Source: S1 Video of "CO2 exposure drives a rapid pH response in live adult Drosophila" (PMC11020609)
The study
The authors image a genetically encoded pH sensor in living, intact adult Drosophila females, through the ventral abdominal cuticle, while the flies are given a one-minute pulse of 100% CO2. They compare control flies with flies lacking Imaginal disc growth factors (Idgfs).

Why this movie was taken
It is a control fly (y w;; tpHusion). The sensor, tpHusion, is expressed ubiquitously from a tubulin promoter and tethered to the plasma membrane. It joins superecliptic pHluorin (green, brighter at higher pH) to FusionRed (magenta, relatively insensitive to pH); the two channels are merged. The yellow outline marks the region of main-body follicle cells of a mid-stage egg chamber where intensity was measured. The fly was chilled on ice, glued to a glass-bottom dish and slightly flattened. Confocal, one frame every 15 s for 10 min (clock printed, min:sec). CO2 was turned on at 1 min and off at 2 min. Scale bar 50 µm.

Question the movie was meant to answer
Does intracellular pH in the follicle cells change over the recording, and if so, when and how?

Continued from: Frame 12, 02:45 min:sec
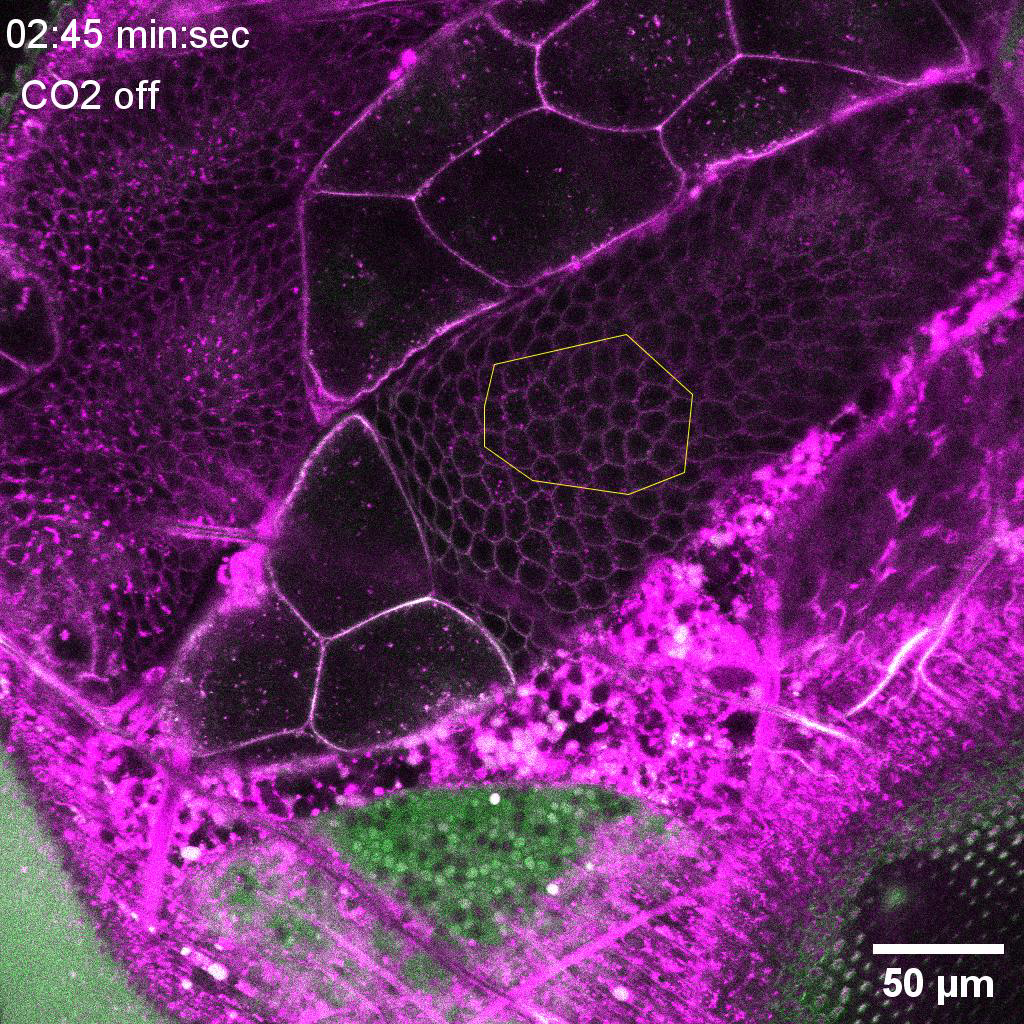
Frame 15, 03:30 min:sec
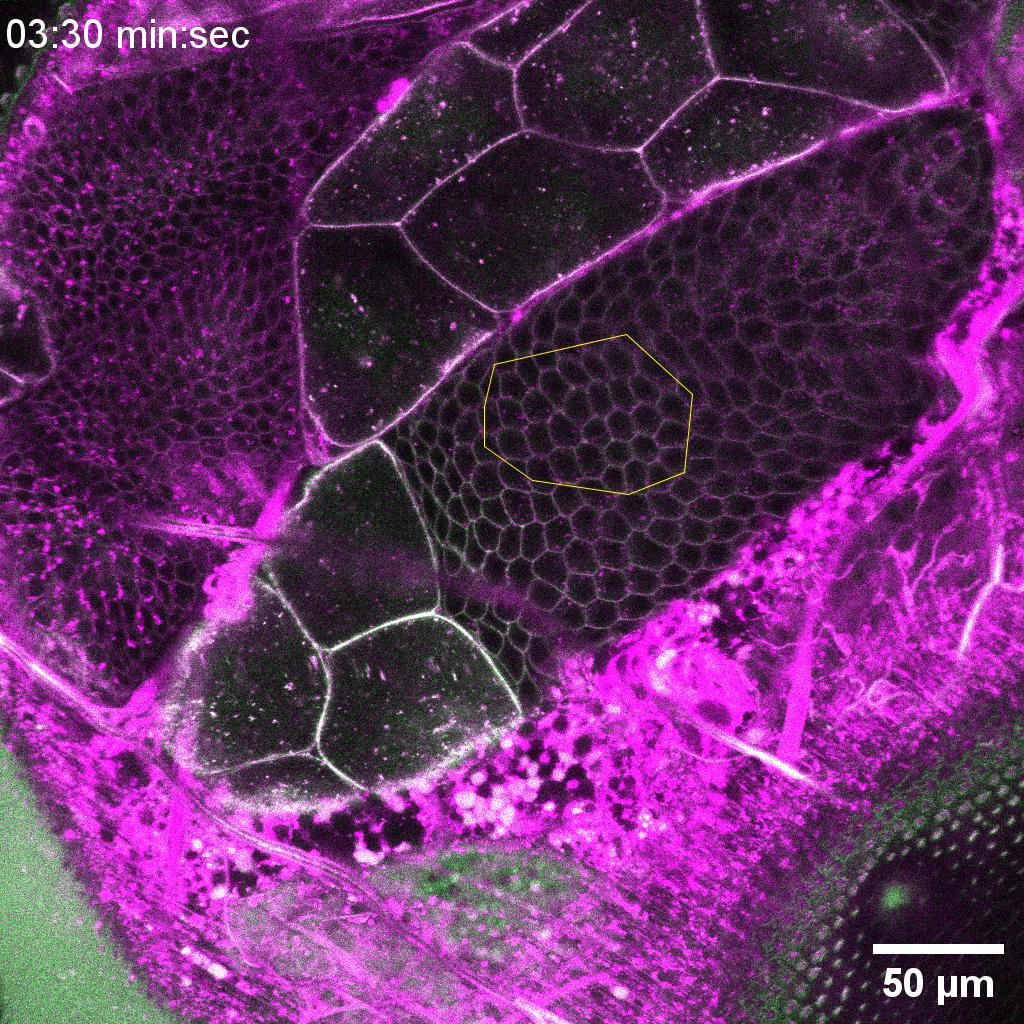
The follicle cells are still recovering, 90 s after CO2 ended, and are about halfway back. Inside the outline, membrane pHluorin climbs gradually relative to FusionRed at each step, to just over half the resting ratio, so their borders lose much of their FusionRed dominance but stay much dimmer than at rest. CO2 washout is probably still consuming protons, perhaps helped by acid-base transport.

Recovery looks uneven but is close to proportional. The lower nurse cells show the strongest pHluorin at their borders and some in their interiors, and follicle cells beside them outshine the sheet's far end. The same ranking existed before CO2, however. Against their own resting ratios, lower and upper nurse cells and the whole length of the sheet have all regained roughly 45–60%. The tissues thus appear to share one clearing process rather than recover in sequence. Fat body stays mostly FusionRed-dominated.

Organ movement continues: the upper nurse cells shift about 10 µm and the granular oval body sinks largely out of focus, so its fading is not a pH response. Bright tubes near the sheet, probably tracheae, fold into loops and are then displaced; such slack could keep air supply intact as organs move.

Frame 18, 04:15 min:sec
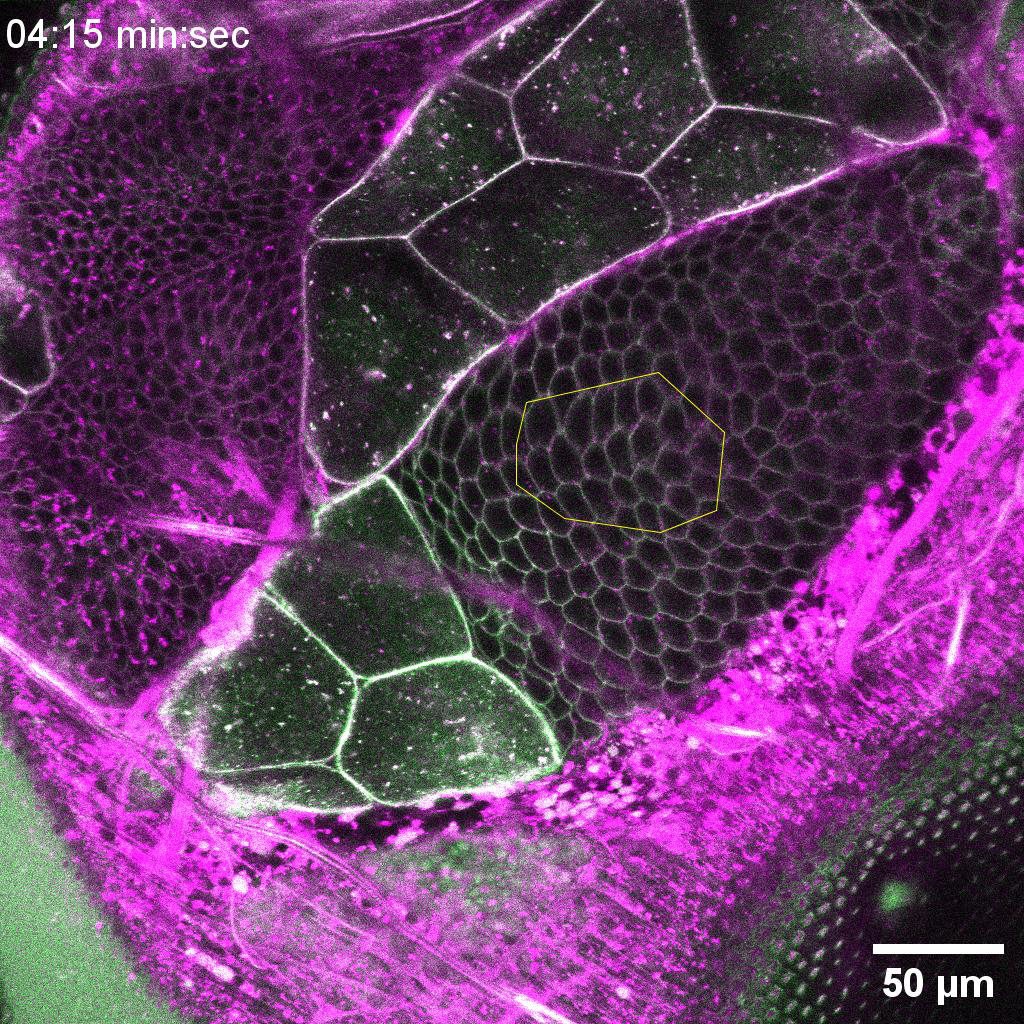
The follicle cells are still recovering, and by 2 min 15 s after CO2 ended they have regained about two thirds of their resting pHluorin/FusionRed ratio. Outlined membranes gain pHluorin at each step but remain dimmer than at rest. pHluorin now dominates the lower nurse cells' borders and is rising inside them, yet these cells were also the most pHluorin-rich before CO2. Set against their own resting ratios, both nurse-cell clusters and the length of the sheet stand at about 60–70%, while the neighbouring epithelium is slightly behind. Continued CO2 washout probably drives this, perhaps helped by acid-base transport.

Movement is again deforming the sheet. At 3:45, follicle cells beside the fat body are flattened against that edge; by 4:00 they have rounded out while the outlined cells hardly move. By 4:15 follicle cells near the lower nurse cells have shifted about 15 µm but those at the far end only about 4 µm, and many between them look larger and more elongated. Elastic stretching would explain this without rearrangement, although a changed optical section may contribute. Neither readily explains a pHluorin gain relative to FusionRed in both follicle and nurse cells, so rising pH remains the better reading.

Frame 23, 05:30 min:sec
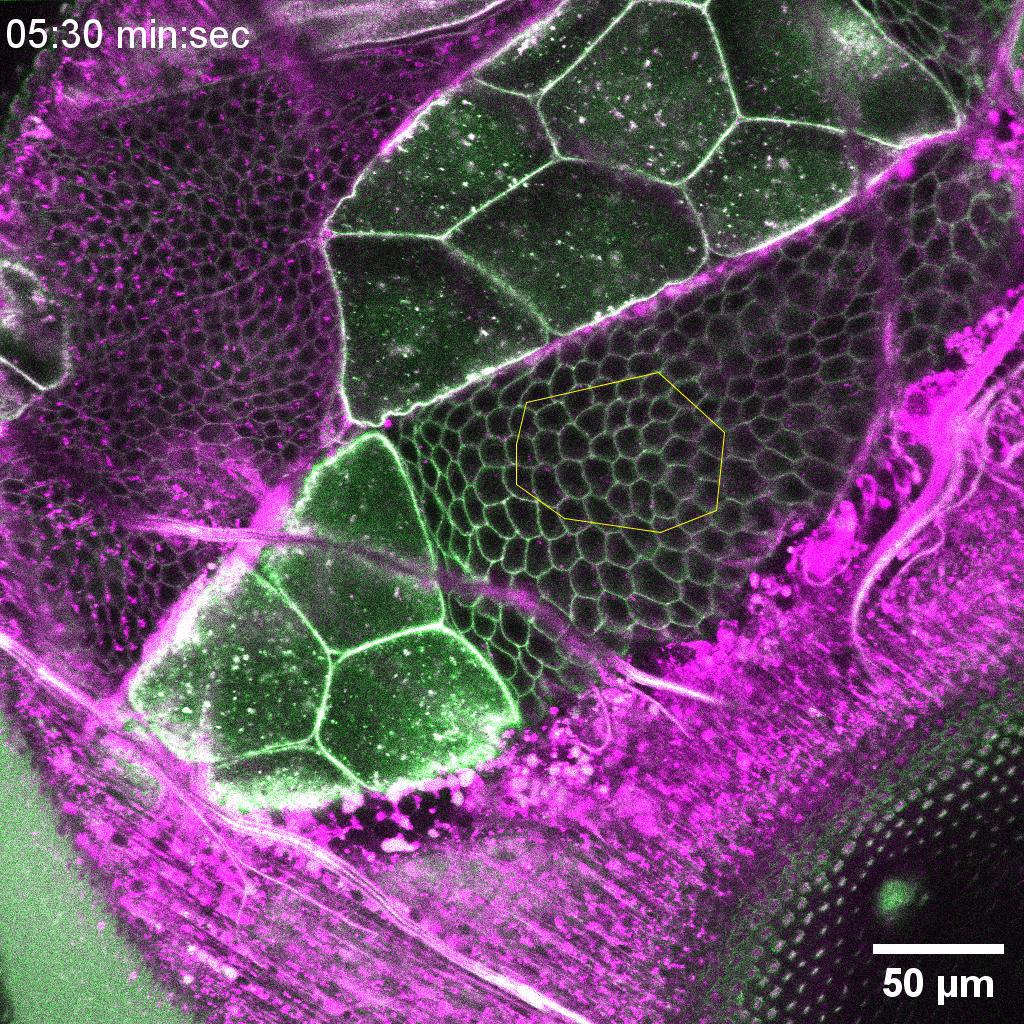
The follicle cells keep recovering from acidification, and pHluorin now outweighs FusionRed along most borders in and around the outlined patch. The gain builds gradually from frame to frame, without a sudden jump, and reaches about 84% of the resting ratio. Most of the acid load arrived within about half a minute, yet 3.5 min after CO2 went off alkalinization is still under way. Washout of CO2 from tissues and hemolymph is probably slow, with acid-base transport perhaps contributing.

The lower nurse cells again show the strongest pHluorin, at their borders and inside, followed by the follicle cells beside them, but this restores the resting ranking rather than marking a lead. Relative to their own resting ratios, both nurse-cell clusters and the sheet have regained similar shares, roughly 80–90%, and only the neighbouring epithelium lags, at about 73%. Fat body stays FusionRed-dominated, which may simply be its normal ratio.

Between 5:15 and 5:30 the near end of the upper nurse-cell cluster shifts about 15–20 µm and its edge scallops again, while the follicle sheet narrows between it and the fat body. This renewed squeezing fits returning muscle activity, but the pHluorin rise preceded it, so compression does not explain the recovery.

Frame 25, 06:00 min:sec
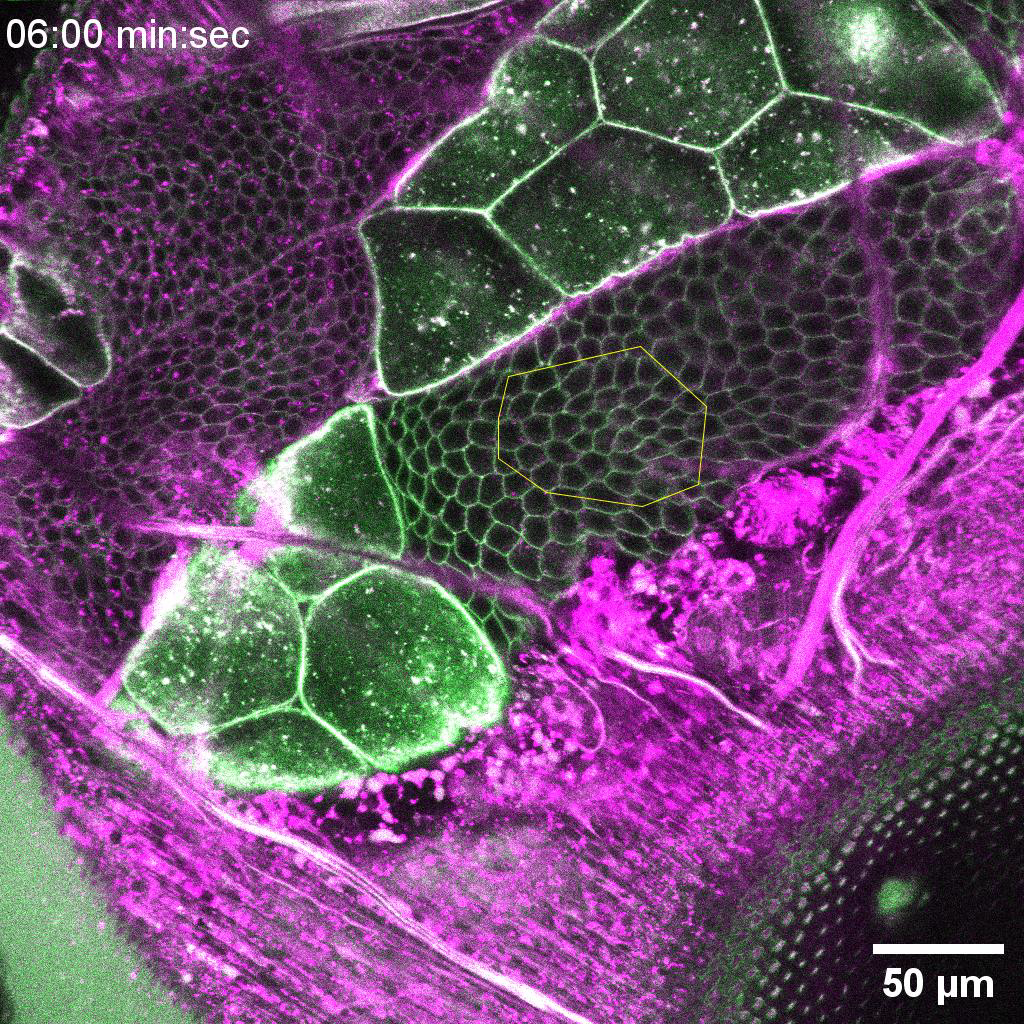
The follicle cells are recovering more slowly now, 4 min after CO2 ended: the outlined membranes keep pHluorin ahead of FusionRed and gain only a few percent, reaching about 86% of the resting ratio. The neighbouring epithelium, which had lagged, closes some of the gap, from about 73% to 81% of its own resting ratio. Slowing would be expected as CO2 washout proceeds and pH approaches its set point, but the follicle cells have not yet reached it.

Meanwhile the epithelium is deformed in two directions. At 5:45 the whole sheet shifts about 19 µm toward the upper nurse cells and many outlined cells lengthen across it; by 6:00 fat body presses in and cells on that side flatten along it. So fast a switch in long axis, with the sheet unbroken, fits elastic strain rather than rearrangement. The upper nurse cells slide 15–20 µm and the largest lower one rounds up, so squeezing, probably muscular, continues. Changing focus may contribute to the uneven border brightness.

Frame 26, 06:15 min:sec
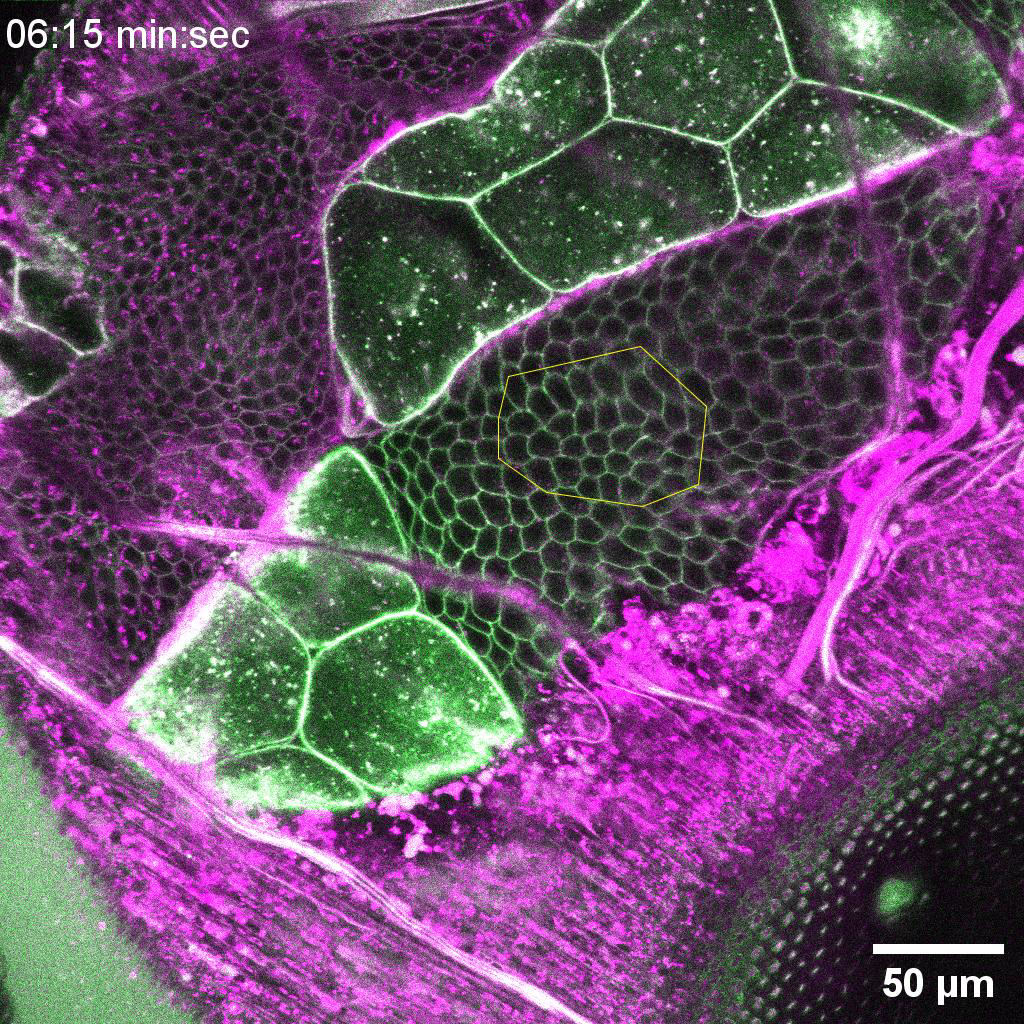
The follicle epithelium is relaxing from its last squeeze, while its pH still edges upward. Many outlined cells that were flattened beside the fat body at 6:00 become rounder and broader, and the sheet widens about 15–20 µm toward that side without breaking. Reversal within one interval again fits elastic recoil.

The neighbouring chambers move differently. The lower nurse cells slide about 15 µm beneath the tube crossing them, exposing more follicle cells beside them. In the upper cluster the nurse cell at the near end lengthens, and the edge facing the sheet loses its scallops and bends around it. Ovarian muscle probably drives this, and a nearby slender tube, probably a trachea, folds into a tighter loop as its slack is taken up.

Membrane pHluorin is modestly ahead of FusionRed in the outlined cells and strongest in the lower nurse cells. The outlined ratio rises only a few percent, to about 90% of rest, a step too small to judge by eye but in line with those before it, so recovery is slow rather than finished.

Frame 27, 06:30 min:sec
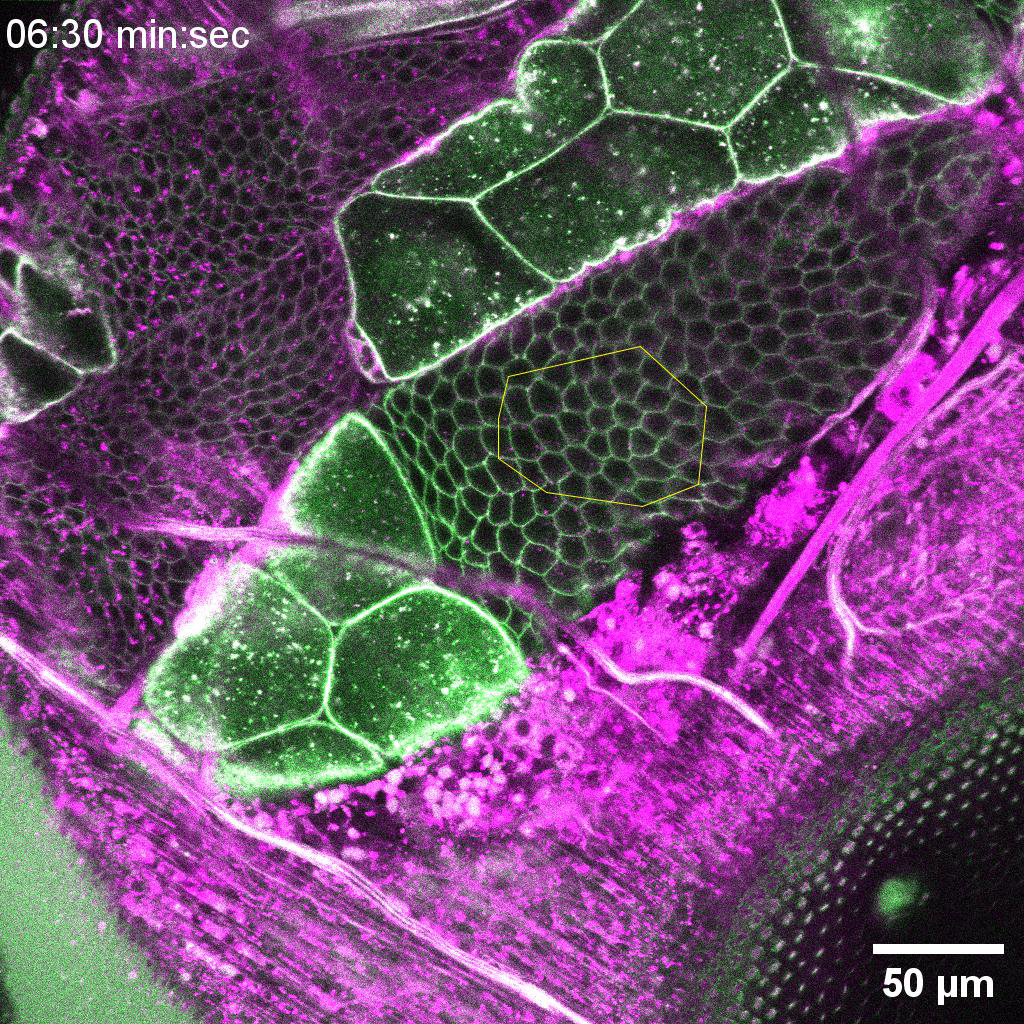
The ovary is being squeezed again, while the follicle cells go on recovering slowly. In the upper cluster, the nurse cell that lengthened at 6:15 shortens again by 15–20 µm. The cluster's edge facing the sheet crinkles finely, and a cell on the opposite side bulges outward. A contracting sheath would probably do this, leaving slack membrane on one side and pushing incompressible cytoplasm out on another.

The lower nurse cells slide back about 12 µm, so more of their leading cell emerges beyond the tube crossing them. The follicle sheet stays continuous; several outlined cells that were elongated become more compact, while many toward its far end now lengthen across the sheet. The slender looped tube opens into a gentle curve, and the stout FusionRed-rich strand, perhaps muscle, loses its bend and looks taut.

Membrane pHluorin in the outlined cells gains a few percent more over FusionRed, to about 93% of the resting ratio, and remains strongest in the lower nurse cells. A second small gain in the same direction, during opposite movements, fits residual alkalinization better than focus.

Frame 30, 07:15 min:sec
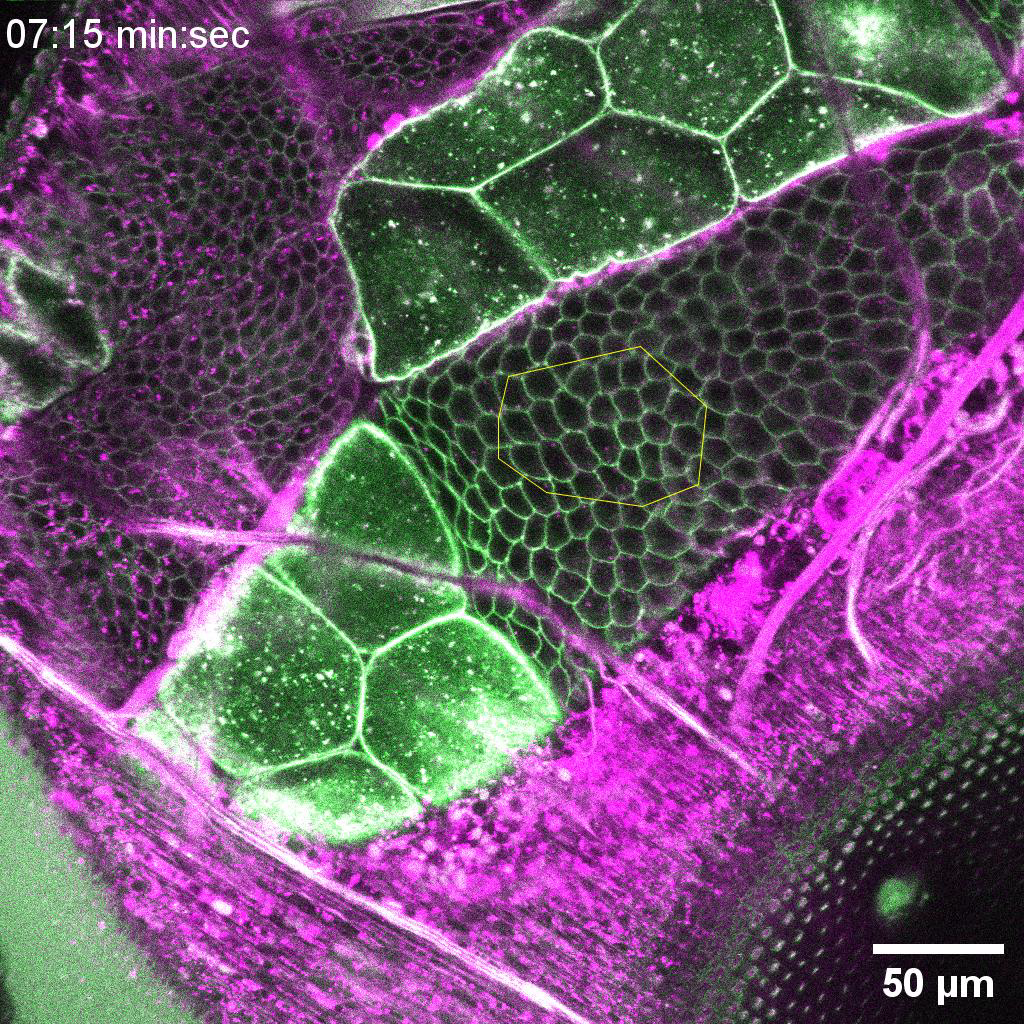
The follicle cells complete most of their remaining recovery while the ovary keeps moving back and forth: by 7:15 the pHluorin/FusionRed ratio in the outlined cells is back at about its resting value, a little over 5 min after CO2 ended. The borders look crisper at 7:15, also toward the sheet's far end, and part of that last gain may be focus, since haze lies inside the outline at 7:00.

The lower nurse cells advance about 15 µm by 6:45, fall back at 7:00 and advance again by 7:15. The stout strand flanking the sheet bends, straightens and bends in step. Repeated ovarian or abdominal muscle contractions probably drive this. In isolated tracts each ovariole contracts about 12 times a minute (PMC1526757), so 15 s sampling would miss most cycles and the true rhythm here is unknown.

Each nurse-cell advance compresses the nearest follicle cells, and by 7:15 a few rows are narrow and elongated. Outlined cells look broader, and the sheet extends toward the strand without visible breaks. In the upper cluster, the bulge opposite the sheet disappears and the crinkled edge largely smooths, supporting release of an earlier squeeze.

